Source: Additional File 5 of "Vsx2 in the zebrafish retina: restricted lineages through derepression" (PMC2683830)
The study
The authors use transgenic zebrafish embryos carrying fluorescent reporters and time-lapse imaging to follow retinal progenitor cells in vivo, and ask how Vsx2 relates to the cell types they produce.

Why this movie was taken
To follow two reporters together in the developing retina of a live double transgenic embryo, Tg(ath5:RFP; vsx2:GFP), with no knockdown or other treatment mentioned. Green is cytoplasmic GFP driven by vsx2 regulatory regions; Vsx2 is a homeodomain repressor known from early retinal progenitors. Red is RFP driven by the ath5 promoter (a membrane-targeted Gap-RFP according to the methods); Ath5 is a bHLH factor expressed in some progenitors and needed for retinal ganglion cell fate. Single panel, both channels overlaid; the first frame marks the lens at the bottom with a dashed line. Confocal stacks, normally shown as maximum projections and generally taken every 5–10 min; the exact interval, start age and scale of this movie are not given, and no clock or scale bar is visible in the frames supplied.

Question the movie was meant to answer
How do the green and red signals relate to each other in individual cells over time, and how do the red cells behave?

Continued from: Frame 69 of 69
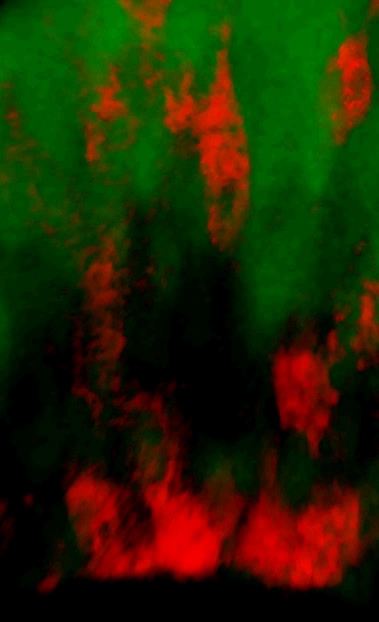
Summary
The retina is a progenitor epithelium in which cells switch on ath5, may divide apically, and send ganglion cells to settle beside the lens. At frame 1, vsx2:GFP fills nearly all of it and few cells carry ath5:RFP. One GFP-poor RFP cell carries its soma apically (frames 1–16), is rounded at the apical surface from frame 17 and elongated again at frame 28. No cleavage is resolved. The product, probably two overlapping daughters, descends with an apical tether (frames 28–45), wavers (frames 48–53) and returns apically (frames 57–61). It then resolves into two bodies (frames 63–65): one stays apical, the other ends just above the basal layer (frame 69). Meanwhile two other RFP cells descend and overlap (frames 4–14), and RFP somata crowd beside the lens, probably a ganglion cell layer forming. Late in the movie GFP falls strongly across the basal and middle epithelium and less apically. Frames 13, 21–27, 44, 46, 47 and 64 repeat neighbouring time points, mostly to change the displayed reporter, and the imaging interval is not given, so hours cannot be assigned.

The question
Partly answered. Strong ath5:RFP generally accompanies low vsx2:GFP. The first RFP cell has a GFP-poor interior before division (frames 1–12) and about half its neighbours' GFP in mitosis (frame 26). GFP-only views show the descending soma about a fifth dimmer than nearby tissue (frame 46) and the two later bodies about 30% dimmer (frame 64). Other RFP cells are dimmed by only about a tenth, or not measurably, which could be inherited protein or overlapping progenitors in a projection. The signals are therefore largely complementary, but strict exclusion and the order of vsx2 loss and ath5 onset are not shown. Red-cell behaviour is clearer: RFP cells move both ways, one enters apical mitosis (frames 17–20), and others accumulate basally (frames 43–69). Sisterhood and final fates remain unproven.

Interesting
1. The probable sisters reverse their descent, then separate (frames 53–69). They could be taking different fates, such as ganglion cell and photoreceptor precursor; in zebrafish, one apical division can yield a ganglion cell and a committed precursor (PMC5767219). Moderately confident of the reversal, less of kinship, low on fate. Test: mosaically label membranes and nuclei, follow single ath5 cells in three dimensions through division, then stain for fate markers.

2. GFP-dark columns with little RFP widen above the basal layer (frames 58–69). They could be vsx2-low cells outside the ath5 lineage, or ath5 cells with undetectable reporter. According to the legend of the same study's transplant movie, daughters of vsx2-low divisions settle in several layers, which fits the first idea. Confident of the low GFP, unsure of its cause, since gaps or signal loss with depth could contribute. Test: add a nuclear marker, then stain for Vsx2, Ath5 and other lineage factors.

3. A membrane knob stays at the apical surface while the soma descends (frames 34–45). The tether might guide or permit the later return. Confident of the attachment, speculative on function. Test: cut the process by laser and compare soma movement with uncut cells.

